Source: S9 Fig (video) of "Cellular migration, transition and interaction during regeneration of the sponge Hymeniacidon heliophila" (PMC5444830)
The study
The authors let internal tissue of the sponge attach to glass coverslips placed inside a cut explant, then remove the coverslips, keep them in seawater at 18–20 °C and film how the attached cells behave during the first hours of regeneration.

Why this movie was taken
It follows cells of two layers in the same field. Basopinacocytes are flat epithelial cells attached to the coverslip; cells with mesenchymal phenotype lie over them. All nuclei are stained live with Hoechst 33342, a DNA dye. Red and green are not two markers: they are the same stain at two focal planes, red for the basal layer and green for the upper layer. Four basopinacocyte nuclei were tracked by hand; the thin coloured lines and dots (blue, green, red, cyan) are these tracks, and their colours do not indicate the layer. Single panel, no added cells mentioned. The methods give one image every 10 min for time-lapse in general; no clock or scale bar is visible in the frames supplied, so this movie's exact duration is unsure.

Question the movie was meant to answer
What do nuclei of the basal layer do over time, within the field and between the two focal layers?

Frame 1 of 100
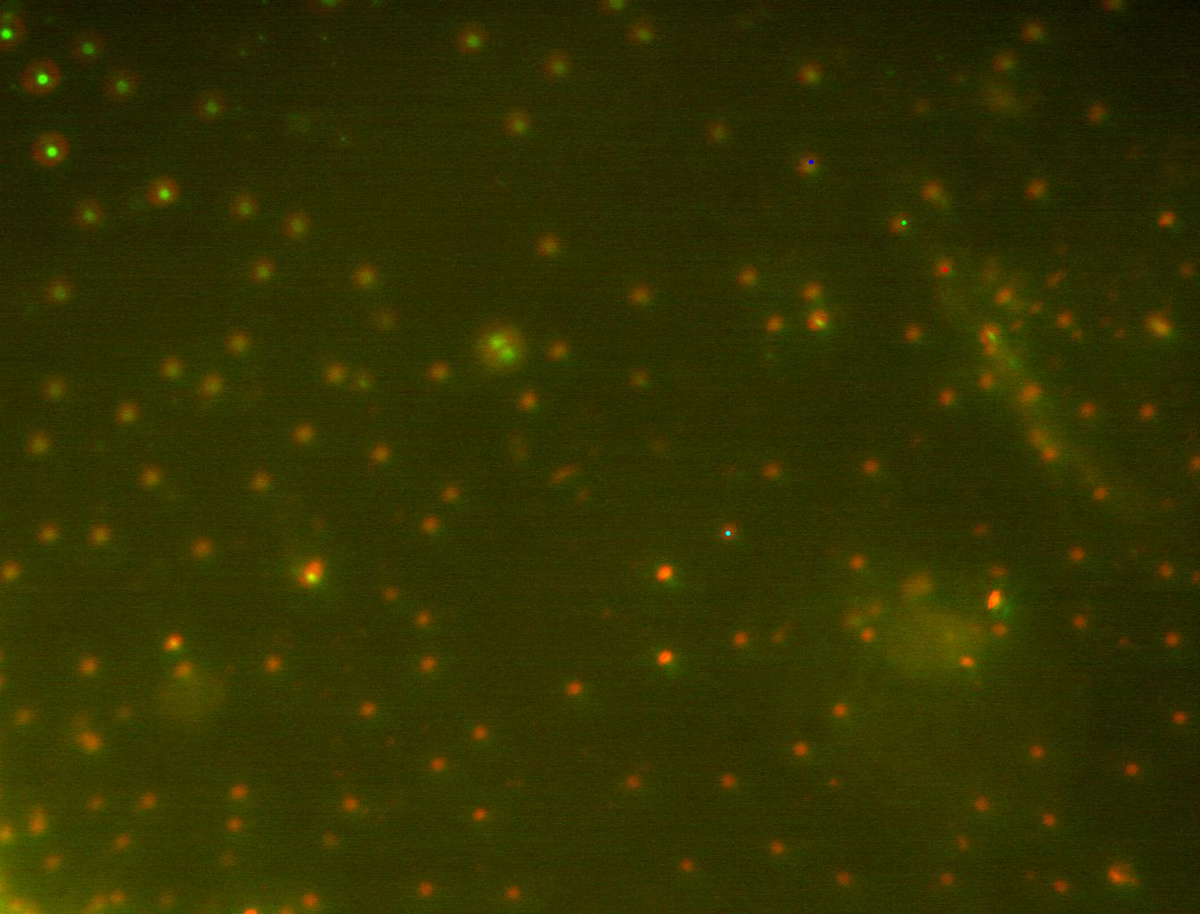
The sponge tissue on this coverslip is a thin two-level living sheet. Basopinacocytes, flat epithelial cells, anchor it to the glass, and cells of mesenchymal phenotype lie above them. Sponges have no muscle or nerves, and in other demosponges wound repair depends largely on cells crawling, changing shape and moving between epithelium and mesohyl, the loose interior [PMC4556153]. The movie asks whether basal nuclei hold their places, as in a static epithelium, or travel within the sheet and between levels.

At the start, the basal layer looks like a sparse, spread monolayer: single Hoechst-stained nuclei sit well apart across most of the field, as expected if each belongs to a broad, thin cell. Cell borders are unstained, so contacts cannot be judged. Nuclei crowd along an oblique strand and around a hazy patch on one side of the field, probably where cells or material pile up above the sheet. A larger body holding several bright spots may be a cell aggregate or a cell with DNA-containing inclusions.

Many nuclei register in both planes, and those in one corner are sharpest in the upper plane; a tilted sample could produce this, so plane alone does not assign cell identity. Four tracked nuclei are marked, three near the strand's upper end and one isolated in mid-sheet, with no path yet, so movement remains untested.

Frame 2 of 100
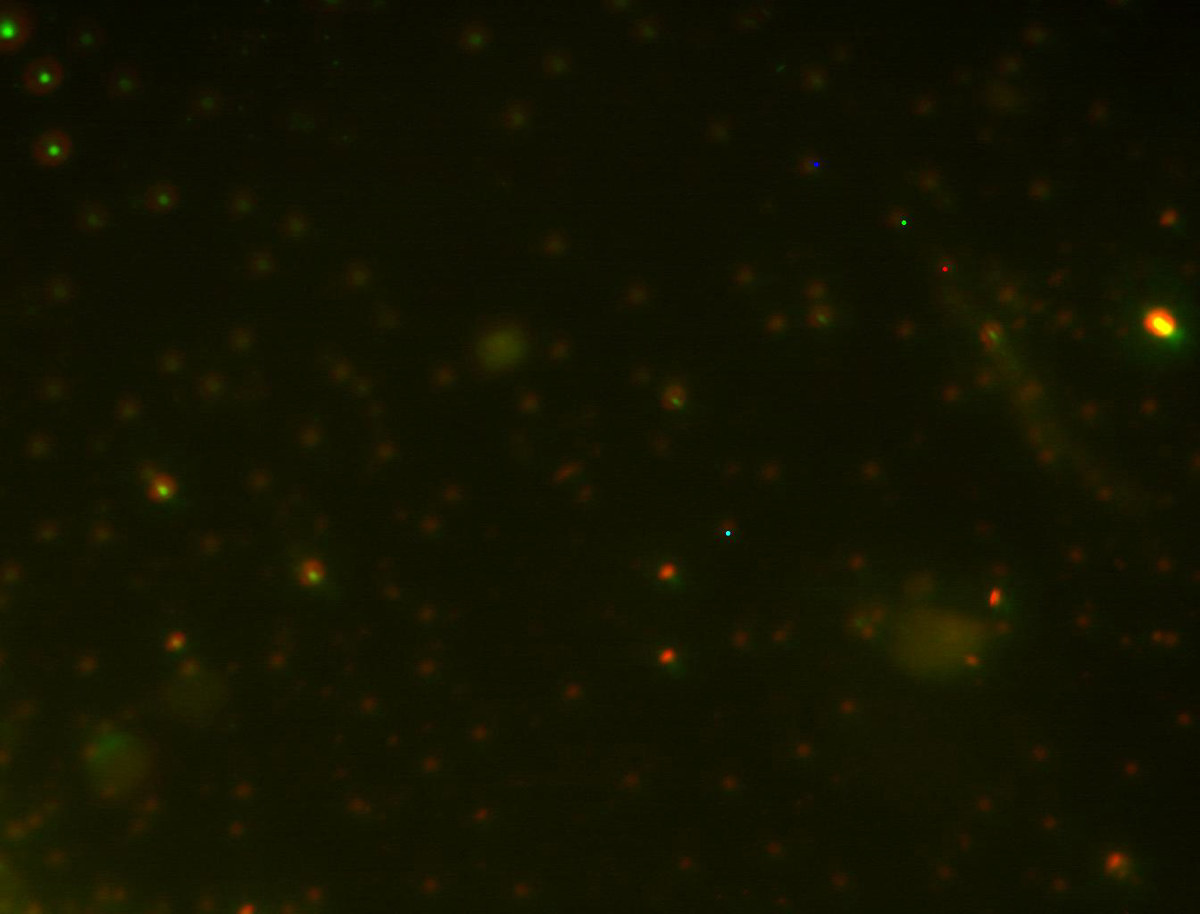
The basal sheet stays in place over one interval, while the more mobile population probably lies above or among it. Most basopinacocyte nuclei keep their neighbours and shift by less than a nuclear diameter, so the spread epithelium has not rearranged. All nuclei and the background dim together by more than half in this single step, which fits a change of exposure or lamp output, not gradual bleaching or DNA loss.

Against that dimming, one nucleus beyond the oblique strand, already brighter than its neighbours, becomes intensely bright and much larger than a basal nucleus in both planes. A large mobile cell coming over the same spot, condensed chromatin or extra dye entry could explain this; one time point cannot separate them. Two other bright nuclei appear beside basal nuclei that were already there, probably mobile cells that crawled in between exposures. The multi-spotted body loses its spots and leaves only haze, so its DNA-bearing contents have moved out of focus or left. Near the crowded corner a rounded body shows for this exposure, its two planes displaced, so it was probably moving above the sheet.

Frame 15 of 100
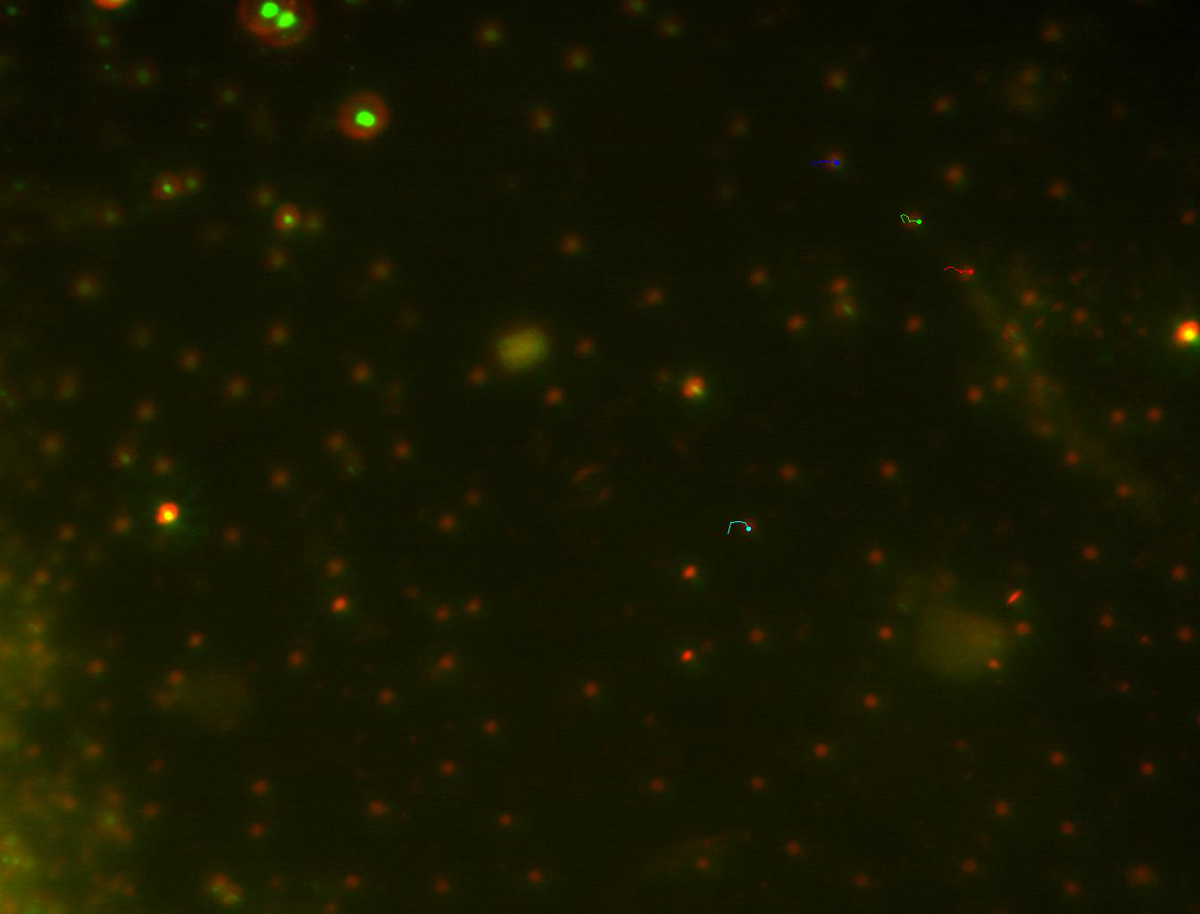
The basal epithelium holds its pattern while other cells move over it. Basopinacocyte nuclei across most of the field, including all four tracked ones, shift in the same direction by similar amounts, slowing with time, and keep their neighbours. Hazy bodies shift with them and the shift is equally large in distant parts of the field, so stage drift is the likelier cause; only the small hooks and wobbles in the tracks hint at individual motion.

Faster cells, probably mesenchymal, move against this pattern. One bright nucleus near the advancing margin lingers, then jumps past its basal neighbours and partly returns. Large nuclei, focused in the upper plane with broad basal-plane halos, arrive abruptly overhead and then stay nearby. A crowded mass also spreads in from one corner, beyond the shared shift, perhaps as tissue moving in to cover the sheet.

The intensely bright nucleus beyond the strand stays bright without visibly splitting, making mitosis less likely. Basal nuclei regain much of their contrast although the background stays dim, so bleaching is not what weakened them; recovered exposure or continuing dye uptake could restore it.

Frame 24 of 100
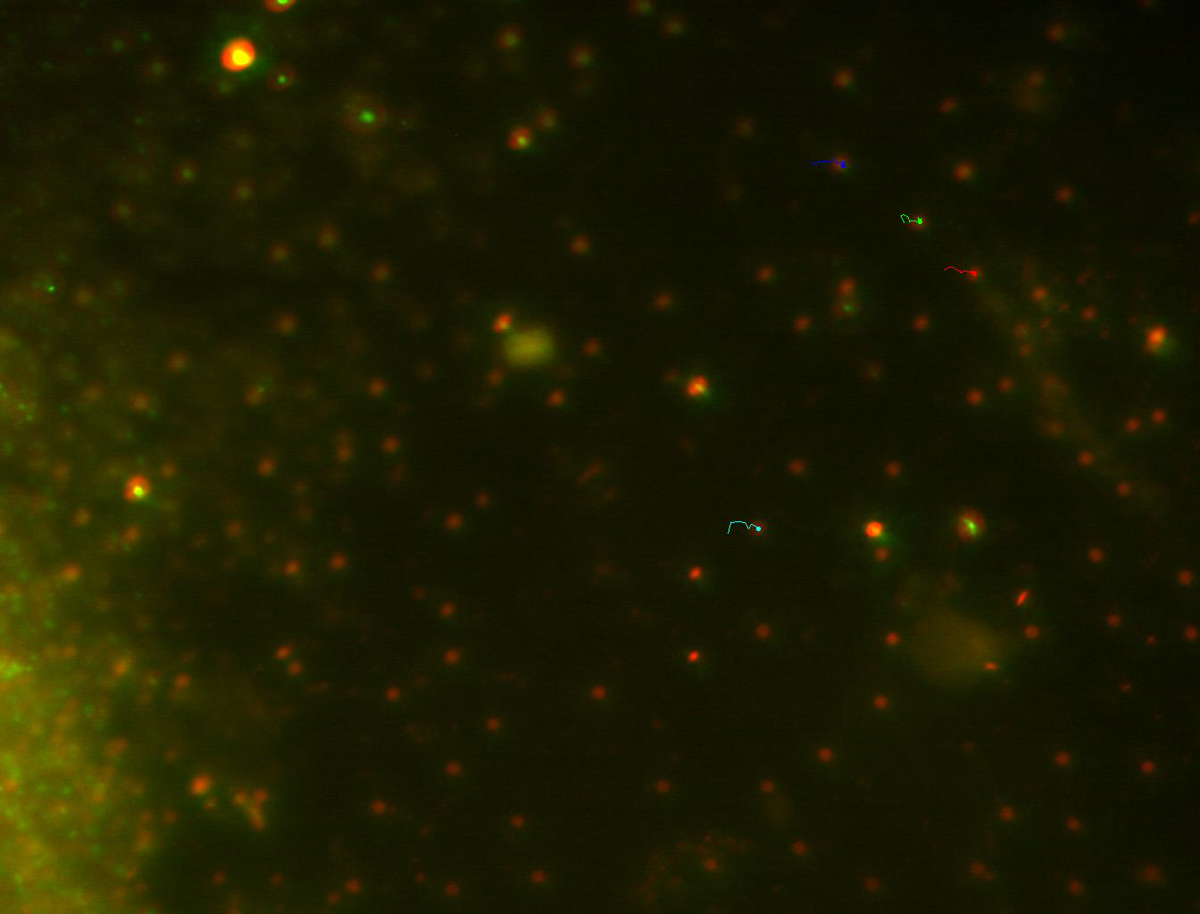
Tissue now begins to spread over the basal epithelium, with mesenchymal-type cells probably trafficking around it. A diffuse edge runs ahead of the dense mass and has covered roughly the nearest quarter of the field. Near and beneath it, basal nuclei lose their fixed pattern from one exposure to the next; beyond it, the four tracked basopinacocytes and their neighbours move only slightly, in step with hazy bodies, so drift still explains their displacement. Many fine upper-plane points arrive with the mass, consistent with cells accumulating over the sheet.

Two bright nuclei leave the crowded side and pass basal neighbours along continuous paths, one ending beside the compact hazy body; such steady progress suggests crawling. Others enter from other margins. The fastest crosses diagonally toward the crowded mass in unequal steps, shorter on average as it approaches, then disappears there. They head different ways, so no single flow carries them.

One large haloed upper-plane nucleus fades in place, through defocus or DNA loss. The bright nucleus beyond the strand moves against the drift and dims, weakening the dying-cell reading. Very large bodies appear for single exposures, once in different places in the two planes, so these were moving above the sheet, perhaps as swimming organisms.

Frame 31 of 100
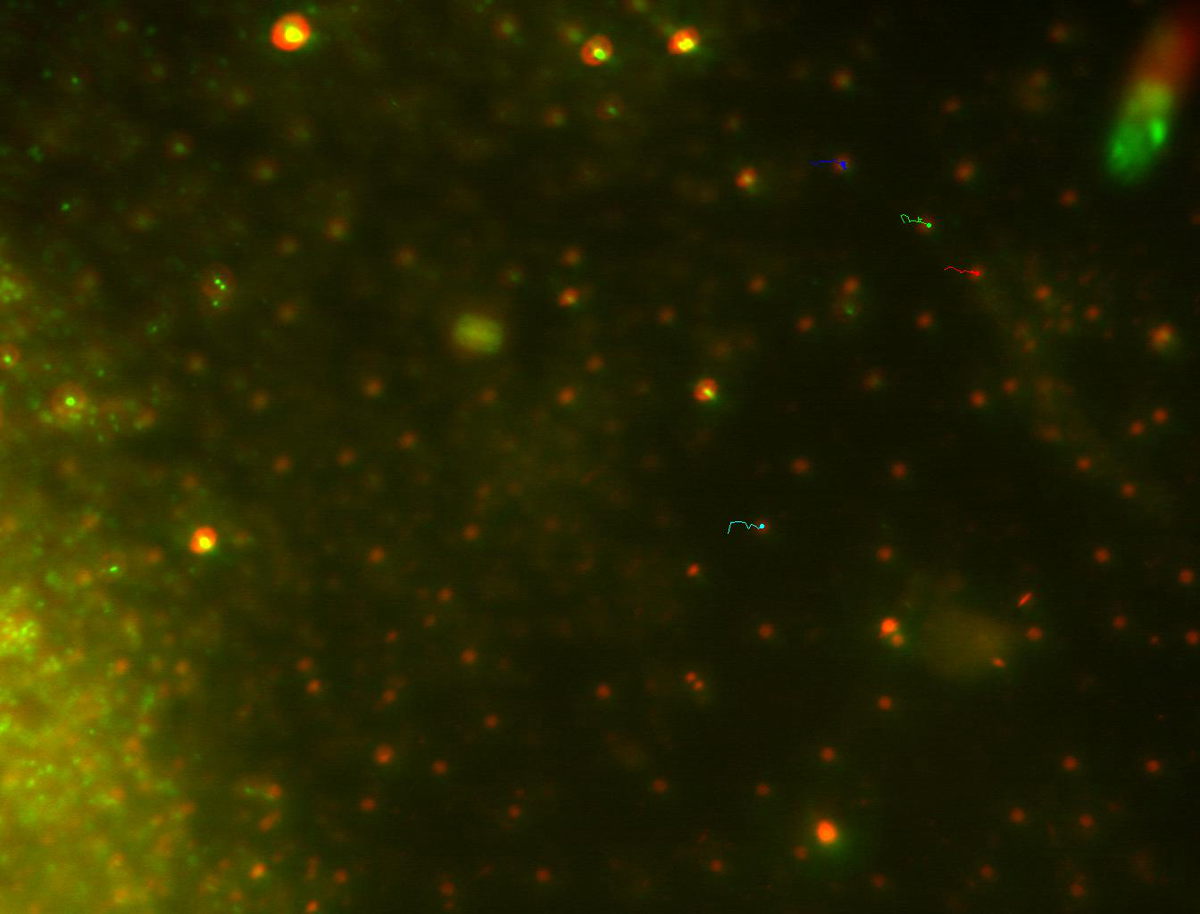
The spreading tissue edge now reaches about the middle of the field, and mesenchymal-type cells stream outward from the crowded side. Beyond the edge the basal epithelium is almost fixed and the four tracked basopinacocytes barely advance; behind it, basal spacing keeps changing, so the sheet is quiet only where it is still uncovered. One bright nucleus steadily passes many basal neighbours, while three behind it travel more slowly the same way. Their shared bias but unequal speeds suggest individual crawling, not one flow. Multi-spotted upper-plane nuclei also emerge from that side, perhaps in cells carrying DNA-rich inclusions.

Near the large hazy body, two bright nuclei meet beside a basal nucleus. One looks elongated there, probably from squeezing; then one disappears from the spot and another bright nucleus lies beside the body.

A big elongated body appears at one margin, then far away one frame later. Its two planes are displaced because it moved between exposures, so it is probably a swimming protist, not a sponge cell; granular, ovoid organisms also cross the field in transmitted-light movies of the same study.

Correction: the compact hazy body slides toward the mass against the drift, so it is not a reliable drift marker.

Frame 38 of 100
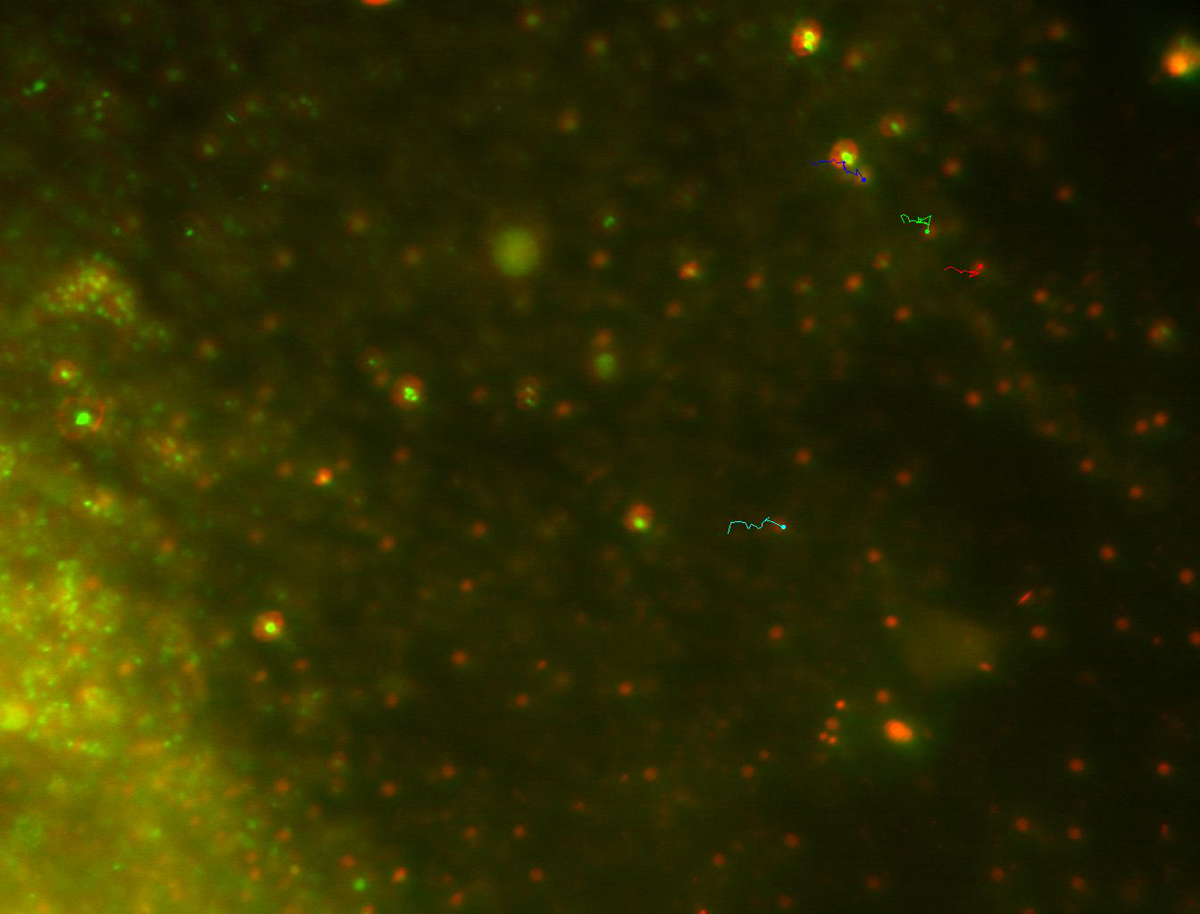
Basopinacocytes begin to move individually as the diffuse edge of the spreading tissue passes over them. The edge reaches the uppermost, second and isolated tracked nuclei within a few exposures of each other, and around then each leaves its small drift path and starts taking longer, irregular steps; distant nuclei still outside the edge stay almost fixed. The covering tissue may pull on the sheet or stimulate its cells to move, but the movie shows only the coincidence. In this species the inner tissue is known to spread outward over areas bearing only basal epithelium during the first 8–24 h [PMC13582140]. None of the tracked nuclei clearly leaves the basal plane.

The isolated tracked nucleus moves away from the mass, and the second zigzags. The uppermost is displaced before a bright, probably mesenchymal, cell comes over it, so that cell cannot have started the movement, though it may push later. Two bright nuclei converge, overlap briefly and separate: one stays behind while the other travels to that tracked nucleus. This looks like contact, not fusion. Another leaves the large hazy body and passes a tracked nucleus, heading toward the mass, so traffic runs both ways. The intensely bright nucleus relocates toward the hazy body, further evidence against a dying cell.

Correction: with the far-side nuclei nearly still, shared drift cannot explain the tracked movements here.

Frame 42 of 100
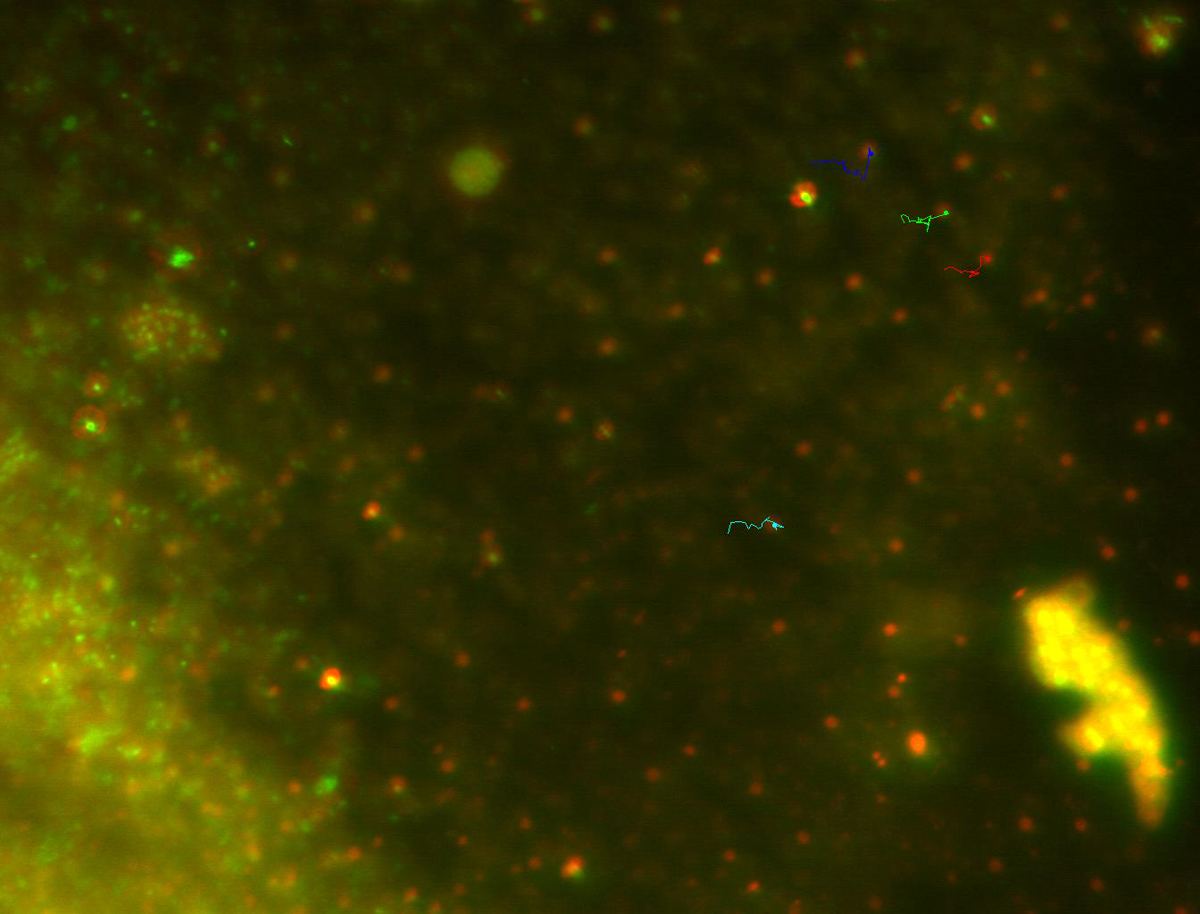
Mobile cells, probably mesenchymal, now cross the basal epithelium in both directions, and one passage coincides with a basopinacocyte's displacement. A bright nucleus travels over the uppermost tracked basal nucleus and on past it; the tracked nucleus ends up displaced in a different direction. Crawling contact could nudge it, though its own reshaping remains possible. The next tracked nucleus moves outward while the isolated one backs slightly toward the mass, so the basal cells are not simply sliding together. The diffuse tissue edge now nears the far margin, and basal nuclei there, still until now, begin to shift as it reaches them.

Another bright, upper-plane nucleus returns toward the crowded side, slowing as it arrives. From the same edge, a rounded cluster of fine DNA-stained points moves outward as a unit, perhaps an aggregate of small cells. Near the intensely bright nucleus, two tiny nuclei travel together past steadier basal nuclei, possibly within one cell.

A huge lobed body appears in one exposure, while neighbouring basal nuclei barely shift. Its coinciding planes suggest it was briefly still; a drifting tissue fragment is as plausible as an organism, and its ragged outline differs from the elongated bodies seen before.

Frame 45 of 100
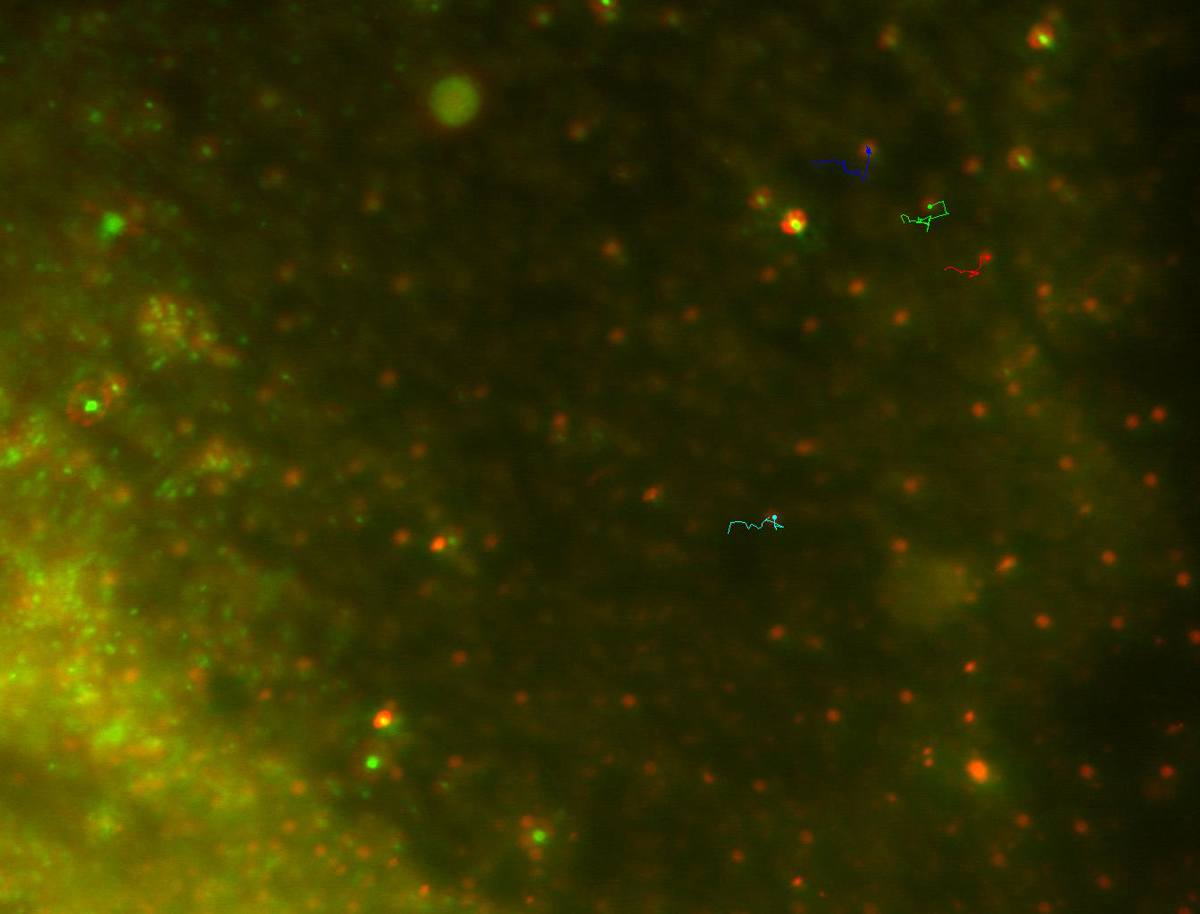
Basopinacocyte nuclei now wobble locally rather than travel, while mobile cells keep crawling among them. The second tracked nucleus reverses most of its recent outward step; the other three barely move. No bright nucleus lies beside it as it turns back, so its own reshaping or tension within the sheet looks more likely than a push, though unstained cell bodies could still reach it.

The bright nucleus near the uppermost track lingers, and a dimmer one crosses past basal nuclei to sit beside it. The intensely bright nucleus moves steadily outward, then slows; the two tiny nuclei go the same way, changing orientation but staying together, which supports a shared cell. Near the mass, two more mobile nuclei converge, while another heads back toward it. The rounded cluster now nearly stalls.

The huge lobed body is gone by the next exposure, and basal nuclei occupy the area it covered. It was therefore probably loose above the sheet, not attached tissue.

